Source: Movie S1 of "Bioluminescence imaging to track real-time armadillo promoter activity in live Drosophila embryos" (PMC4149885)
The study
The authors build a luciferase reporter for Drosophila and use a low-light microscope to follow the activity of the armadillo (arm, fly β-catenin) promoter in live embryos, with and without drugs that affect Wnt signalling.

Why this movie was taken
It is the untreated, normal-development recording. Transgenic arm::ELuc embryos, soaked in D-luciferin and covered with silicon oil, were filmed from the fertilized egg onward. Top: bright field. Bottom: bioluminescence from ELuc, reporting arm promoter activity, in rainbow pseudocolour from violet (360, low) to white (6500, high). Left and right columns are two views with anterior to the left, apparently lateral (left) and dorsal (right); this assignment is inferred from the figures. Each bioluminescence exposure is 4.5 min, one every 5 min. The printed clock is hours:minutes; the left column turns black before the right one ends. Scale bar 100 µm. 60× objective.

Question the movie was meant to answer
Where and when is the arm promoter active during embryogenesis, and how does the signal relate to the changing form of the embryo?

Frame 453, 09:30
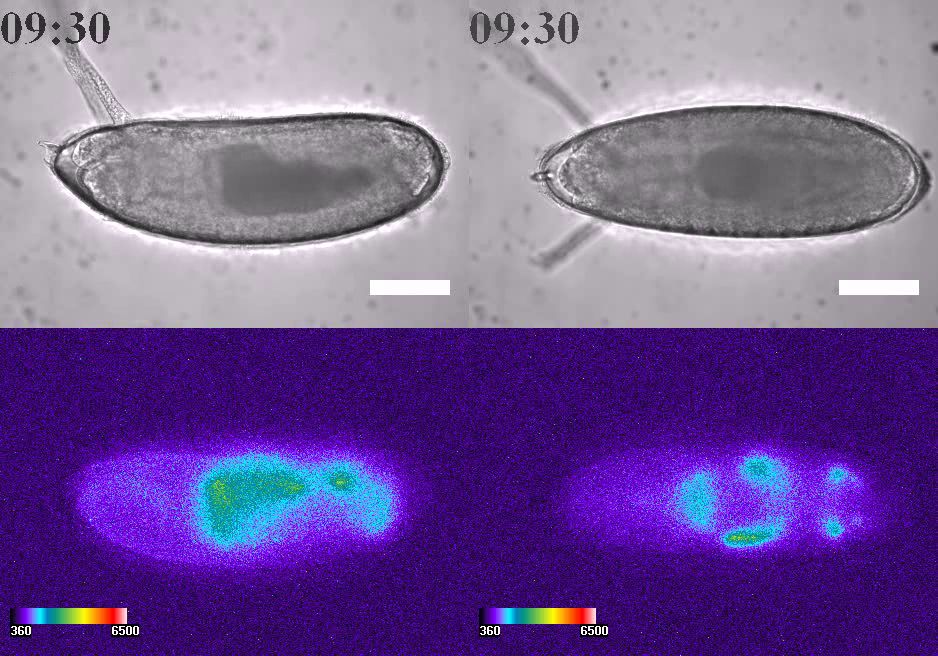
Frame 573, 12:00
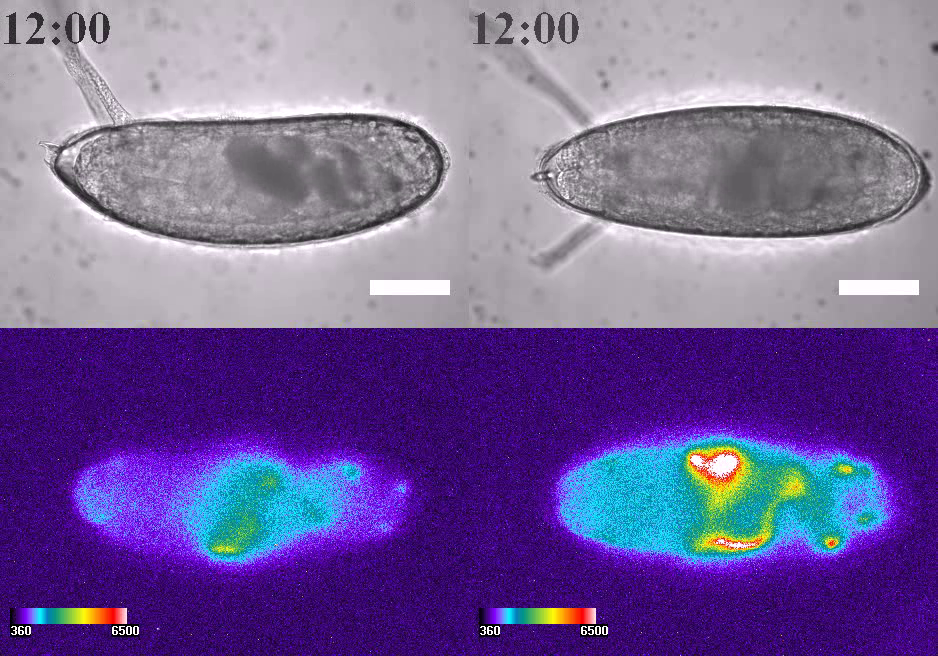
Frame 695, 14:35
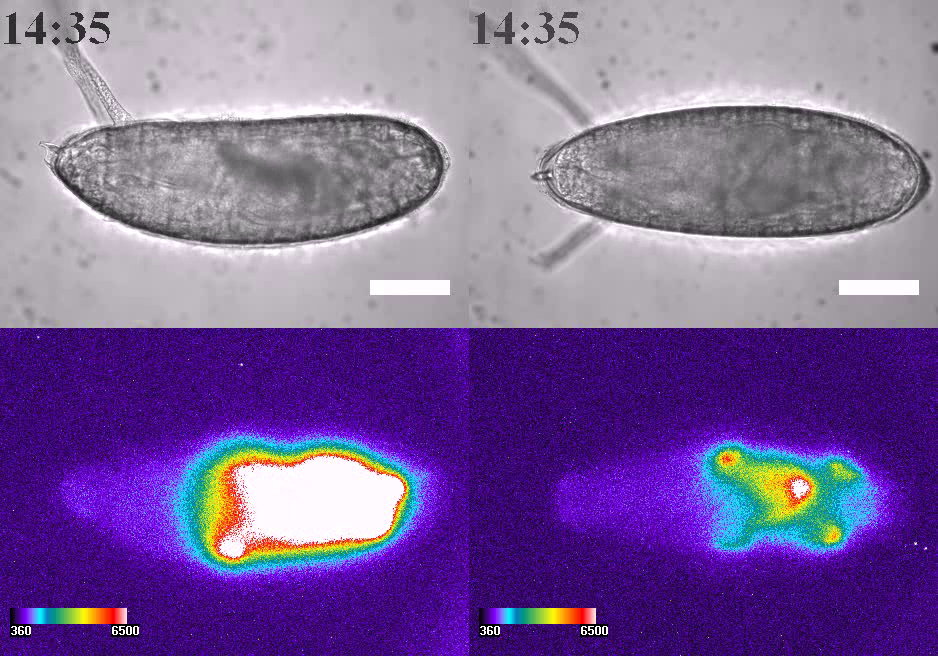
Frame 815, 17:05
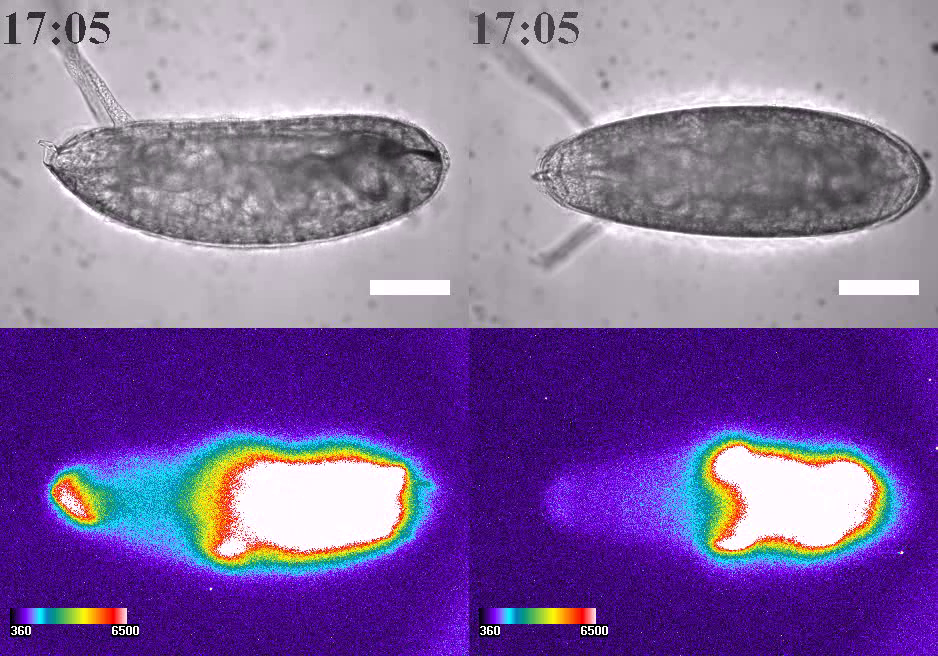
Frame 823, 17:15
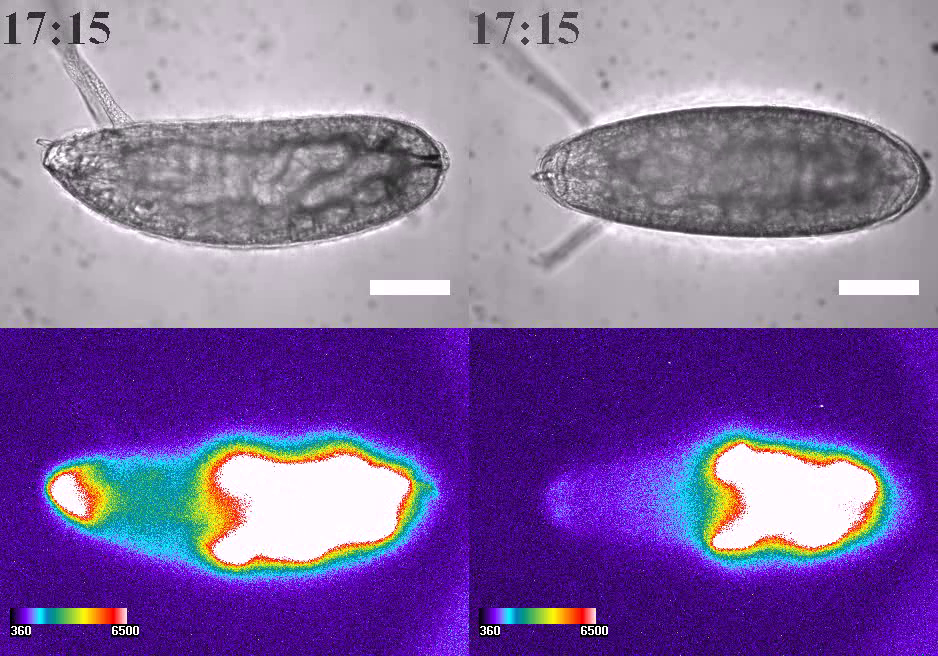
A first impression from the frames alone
A body-wide dip starts after the first muscle twitches and comes before the gut surge in each embryo. Seen: movement starts at about 12:05 (lateral) and 12:35 (dorsal). Lateral light then falls to a low at about 13:10-13:15, with the head down about fourfold in 25 minutes, and its gut saturates by 13:45. The dorsal embryo loses its head light after about 13:30, is low at 14:35 and surges by 14:55-15:00. The order movement, dip, gut-only surge is the same in two separate runs. Inference: newly active muscle may draw down oxygen or ATP, after which gut is resupplied and head is not; cuticle formation or redistribution of luciferin from head to gut are alternatives. A promoter would have to switch off and on within tens of minutes to do this.

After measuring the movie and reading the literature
Embryo head light collapses before gut brightens
In two of two untreated fly embryos carrying a light-making reporter, the front half loses most of its light in about half an hour, some 45 to 90 minutes after the first muscle movements and around when the gut starts to become very bright; the speed suggests a change in the light reaction rather than in the gene studied, but the cause was not tested.

What caused the dip was not tested: there is no paralysed embryo, no constantly expressed luciferase, no renewed luciferin and no oxygen or ATP sensor. What follows separates sight from inference.

A late fly embryo begins to move, forms cuticle and matures its gut. In two of two untreated embryos the light also changes sharply. Lateral head light falls about 5.6-fold between 12:40 and 13:20; dorsal head light falls about ninefold, mostly between 14:05 and 14:30. At the steepest point light drops by a third in five minutes. Gut regions fall only 1.2-1.9-fold, then climb into saturation. One embryo is steady or rising while the other dims, with flat background and steady sharpness, so camera and focus are not to blame.

Movement starts first, at 12:05 and 12:35, but evidence that it causes the dip is weak. Light keeps rising for 45-60 minutes after movement begins in both. Lagged tests gave one borderline result in ten and nine clear negatives, with few points. Movement is stronger later, when the gut is brightest. In the ionomycin embryo a 1.7-fold gut dip follows movement, but its gut surge came nearly an hour before movement. All three developing embryos also show an abrupt collapse near gastrulation, before muscle exists. The BIO embryo does not develop and cannot serve as control.

The speed argues against promoter switching: light halves in about eight minutes and no destabilising tag is described. In three of three hatching embryos the front relights within 10-15 minutes, tip first. That fits enzyme waiting for substrate or oxygen. Because relighting begins at the tip, it does not prove that the whole dark head held enzyme. Luciferin was supplied once for five minutes. I favour altered luciferin access or use (about 40%) within a broader non-promoter reading (about 80%). Cuticle formation cannot explain the earlier collapse, and should not alone dim deep gut.

The paper treats the pattern as expression moving rearward, then appearing in the head. Fig. 2a contains the lateral fall; Fig. 2b misses the dorsal one by sampling at 13:30. Uneven D-luciferin distribution is a known problem in flies (PMC10721803), so this is a new instance of a known confound. What remains new is its speed, extent and timing in these two embryos.

A decisive test is constant ELuc in paralysed and moving embryos with luciferin injected after the dip: a relit head would show substrate limitation.

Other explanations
1) MUSCLE DRAWS DOWN OXYGEN OR ATP (about 13%). For: movement precedes a dip in 3 of 3 moving embryos (ionomycin: gut only). Against: light rises for the first 45-60 min of movement in 2 of 2; lagged tests (0-60 min) found no reliable link between movement bursts and later falls. The strongest, lateral gut r = -0.34 at 55 min, had permutation p = 0.05, one of 10 tests; the other nine gave p = 0.16-1.00 (24-33 points in dip windows, so weak power). Mean movement is higher after the dip, when gut is brightest (lateral 11.9 to 17.9, dorsal 8.5 to 11.6). Ionomycin surge precedes movement. Abrupt collapses occur before muscle in 3 of 3 developing embryos.

2) OTHER OXYGEN/METABOLIC SHIFT, incl. tracheae (about 15%). For: beetle luciferase needs oxygen and ATP (established); could cover early and late falls. Against: dark, gas-like trunks appear after the surge in the lateral embryo (about 14:45-15:00) but before the dip in ionomycin (about 16:05).

3) HEAD-TO-GUT REDISTRIBUTION (a form of the luciferin account, counted there). For: gut brightens next. Against: total light first falls about twofold and gut falls too, though part of that may be lost overlying glow.

4) ARM PROMOTER SWITCHING OR LUCIFERASE LOSS, the paper's reading (about 17% for the fall; higher for the gut rise). For: promoterless ELuc gave no signal (paper, data not shown); late gut rise also occurs in ionomycin. Against: 8-min half-time, near-synchrony, quick relighting.

5) UNKNOWN/MIXED (about 12%). 6) FOCUS, ROTATION, GAIN OR DISPLAY (<3%): rejected.

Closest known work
NEAREST OPENED: PMC4149885 (same embryos) already shows the late posterior rise, lateral head fall and relighting, read as arm transcription. Left as new: minute-scale speed, dip in both gut and head, the dorsal dip missed by Fig. 2b, timing against movement, and doubt about the promoter reading.
PMC10721803 (opened, passages): low D-luciferin tissue permeability gives uneven distribution; Luc/D-luciferin signal in tubP-Gal4 flies inferred to come from body surface. Same confound; adult/fed flies, no embryonic time course.
PMC4161938 (abstract only): D-luciferin membrane transport can limit light in cells.
PMC7746254 (opened, passages): larval waxy cuticle blocks most small molecules; says nothing on timing here.
PMC4736026 (opened, passages): tracheal gas-filling needs differentiated muscle; no luminescence.
PMC5312090 (opened, passages): fly oxygen-response sensor; no dip at first movement in passages seen.
PMC3269133 and PMC4049853 (embryo permeabilisation) could not be opened.

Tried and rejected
Camera, gain or background change: rejected. Defocus or rotation: rejected. Wave of loss along the body: no clear wave. Movement-light coupling at zero lag: r 0.17, -0.10 head; 0.06, 0.02 gut. At lags 0-60 min with permutation: no reliable link, one borderline p = 0.05 of 10 tests; movement is sampled once per 5 min, so brief coupling would be missed. Uniqueness of the dip: rejected, earlier collapses in 3 of 3 developing embryos. Tracheal filling as trigger: inconsistent order. BIO movie as no-movement control: too abnormal. Eight literature searches found no direct match.

